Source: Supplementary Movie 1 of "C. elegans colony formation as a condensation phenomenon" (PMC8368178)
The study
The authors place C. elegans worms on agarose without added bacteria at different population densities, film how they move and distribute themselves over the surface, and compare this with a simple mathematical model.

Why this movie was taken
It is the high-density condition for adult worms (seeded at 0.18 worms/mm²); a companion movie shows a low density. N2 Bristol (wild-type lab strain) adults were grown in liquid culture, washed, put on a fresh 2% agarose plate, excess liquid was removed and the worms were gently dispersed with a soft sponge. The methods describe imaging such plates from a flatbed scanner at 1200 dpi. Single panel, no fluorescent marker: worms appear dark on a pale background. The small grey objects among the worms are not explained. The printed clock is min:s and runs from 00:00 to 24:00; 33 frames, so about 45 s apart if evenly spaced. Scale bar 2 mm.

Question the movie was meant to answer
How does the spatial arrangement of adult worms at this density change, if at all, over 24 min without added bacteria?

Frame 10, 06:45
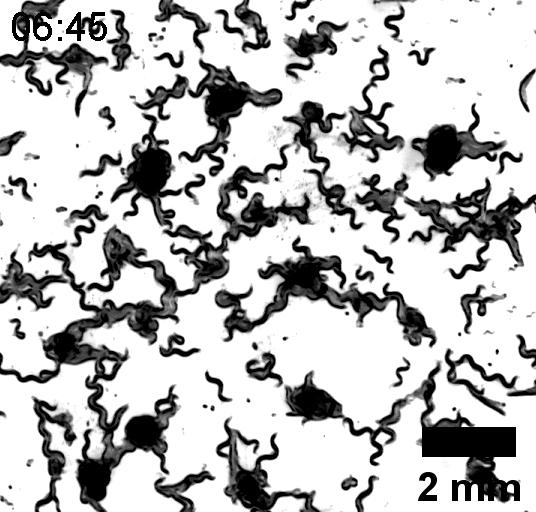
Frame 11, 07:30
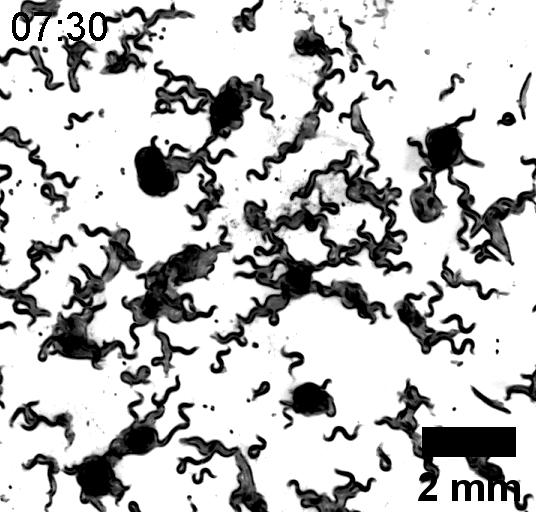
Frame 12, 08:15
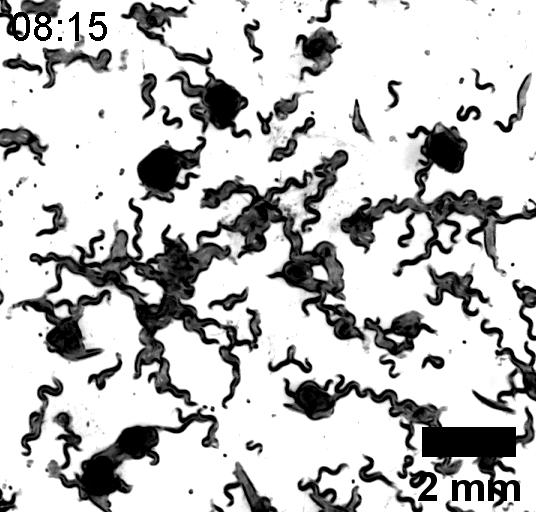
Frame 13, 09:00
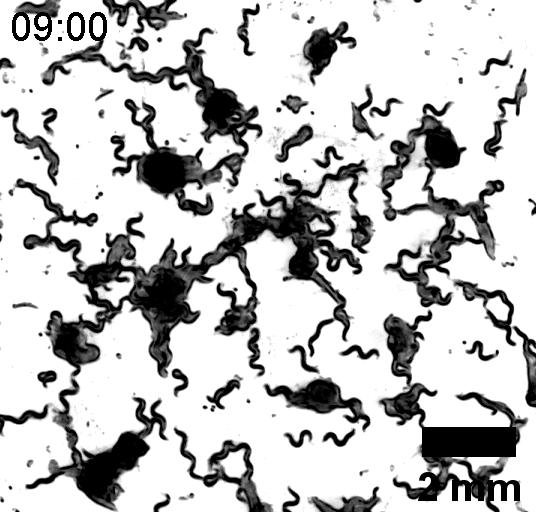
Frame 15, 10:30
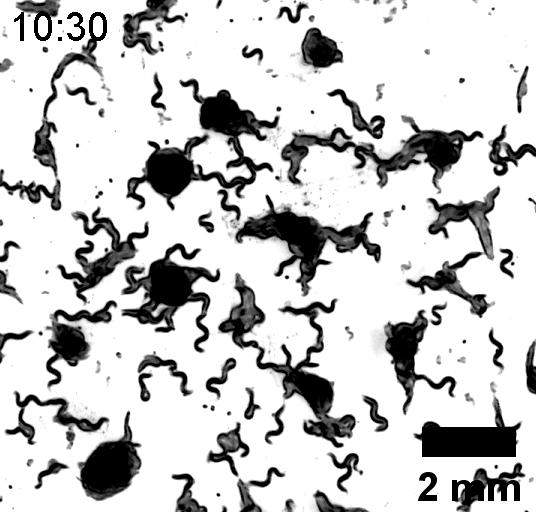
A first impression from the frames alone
Clusters of living worms coalesce like drops, with neck filling followed by rounding. Seen: in three pairs a short bridge thickens, the neck fills and the joined body rounds into an oval; for the later two pairs the merged body lies near the area-weighted midpoint of the originals. Established: earlier work reports that surface tension of water holds colliding C. elegans together, and that killed worms formed no pattern (PMC6379388). Inference: the worm mass may have an effective surface tension from shared water plus a fluidity from worm movement. Two parts of one behavioural cluster crawling together would look similar.

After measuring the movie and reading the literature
Worm clumps join and round up like drops
In one movie, three of three followed pairs of worm clumps draw together, merge and become round within a few minutes; the authors already show one of these mergers and already compare the clumps to liquid drops.

Untested first: nothing in this movie can identify the force. There is no surfactant, humidity or paralysed-worm condition, cores are saturated black, and frames are 45 s apart. The companion movies cannot test repetition: one shows no colonies and two show a single colony each.

When crowded C. elegans adults sit on agarose without bacteria they gather into dense clumps. The observation that clumps merge and round is real in 3 of 3 followed pairs, all in one movie. The movie has no drift or repeated frames. Strands become a neck, the neck fills and the outline rounds. Necks widen from about 0.2 mm to 0.7-1.0 mm in about 4-5 min, and aspect ratio falls from 2.0-2.5 to about 1.0-1.1. This holds across segmentation settings in 2 of 3 pairs; attached strands confuse the right pair.

The reader's claim that two bodies lie near the weighted midpoint holds at rest for 1 of 3. The upper-left body stays there, the right body starts there and drifts past the middle, and the lower-left body sits nearer the larger core.

Is this a fluid with an effective surface tension? Rounding fits, and water surface tension is reported to hold colliding worms together. Against a simple drop, clumps begin approaching while 0.7-0.8 mm apart in 3 of 3, area ratio varies from 0.77 to 1.08, and a lone colony in Movie 4 stays elongated for about 19 min. Rounding time against size is inconclusive. One core emptying into the other is unlikely for two pairs and not fully excluded for the lower-left.

Strands might pull clumps together, but a corrected test is weak: within the merging pairs, distance fell in 9 of 11 frames with a strand and 6 of 10 without, and no non-merging pair had a strand to serve as control.

The source paper already has the finding. Fig. 5b shows the upper-left pair from this movie in the same stages, the text says two circular colonies coalesce into one circular colony, and the Discussion calls colonies liquid-like and "suggestive of surface tension". Its supplement applies a curvature term and finds it weak. Figs 1-4 do not measure fusion. Annelid blobs are described as coalescing with an effective surface tension. What is left is two more mergers, rough rates and an approach whose cause is open.

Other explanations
1. Worms crawl along or pull on strands and re-gather, with no surface-tension rounding. For: approach precedes core contact in 3 of 3 and strands are visibly worms. Against or missing: pairs closed in 9 of 11 strand frames but also in 6 of 10 strand-free frames, and no non-merging pair had a strand, so the strand effect is weak and uncontrolled. About 0.4.
2. One core empties into the other. For: lower-left body stays near the larger core (0.28) and B shrinks once at f11. Against: B recovers at f12, and upper-left and right keep both bodies until joining. About 0.1.
3. Two parts of one cluster never separate. Against: upper-left cores are separated by clear background at f17. Not excluded for the other two, which are near strands or neighbours for much of the time. About 0.05 for all three.
4. Display or segmentation artefact. Against: no drift or repeats, robust for 2 of 3 pairs and visible by eye in 3 of 3. About 0.03.
5. Entanglement or oxygen-related clustering in place of water tension: reported for annelid blobs, and oxygen for C. elegans on bacteria. Cannot be separated here.

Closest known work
Nearest: PMC8368178 (source, opened): the same upper-left merger, with the same coalescence and liquid/surface-tension analogy. Left as new: two more mergers, rough rates, the pre-contact approach.
PMC6379388 (opened at keyword passages): water surface tension holds colliding C. elegans together; dead worms form no obvious pattern; high humidity collapses the network into simple aggregates. Its 'coalescence' is of network compartments; no neck or rounding measurement in the passages read.
PMC10523214 (review, opened at keyword passages): annelid blobs coalesce, with an effective surface tension and measured rheology. Different animal, in water, by entanglement.
PMC7202895 (opened at keyword passages): small N2 aggregates merge and domains coarsen; on bacteria, oxygen-driven.
PMC6522220, PMC13252393, PMC10495593: search openings only, not opened. The Deblais Tubifex kinetics paper was known only through the source and the review.

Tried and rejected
Pooled strand comparison (-164 vs -4.5 um per frame): misleading, because every strand frame came from the three merging pairs; my first draft wrongly said one came from another pair. Split within those pairs it shrinks to -164 vs -74, and with a wider corridor to -150 vs -60.
Rounding time against size: inconclusive, three pairs with overlapping errors. My first draft counted it against a drop; withdrawn.
Neck scaling law: not attempted, since 45 s frames and three events cannot separate exponents.
Midpoint test: weak, because a just-joined mask is at the midpoint by construction.
Projected area as volume: height unknown and worms come and go.
Further mergers flagged automatically: f13 near (290,222)-(301,264) is a loose branching mass, not two compact cores; f20 and f27 were unjoined and taken as tracking mismatches, not viewed.

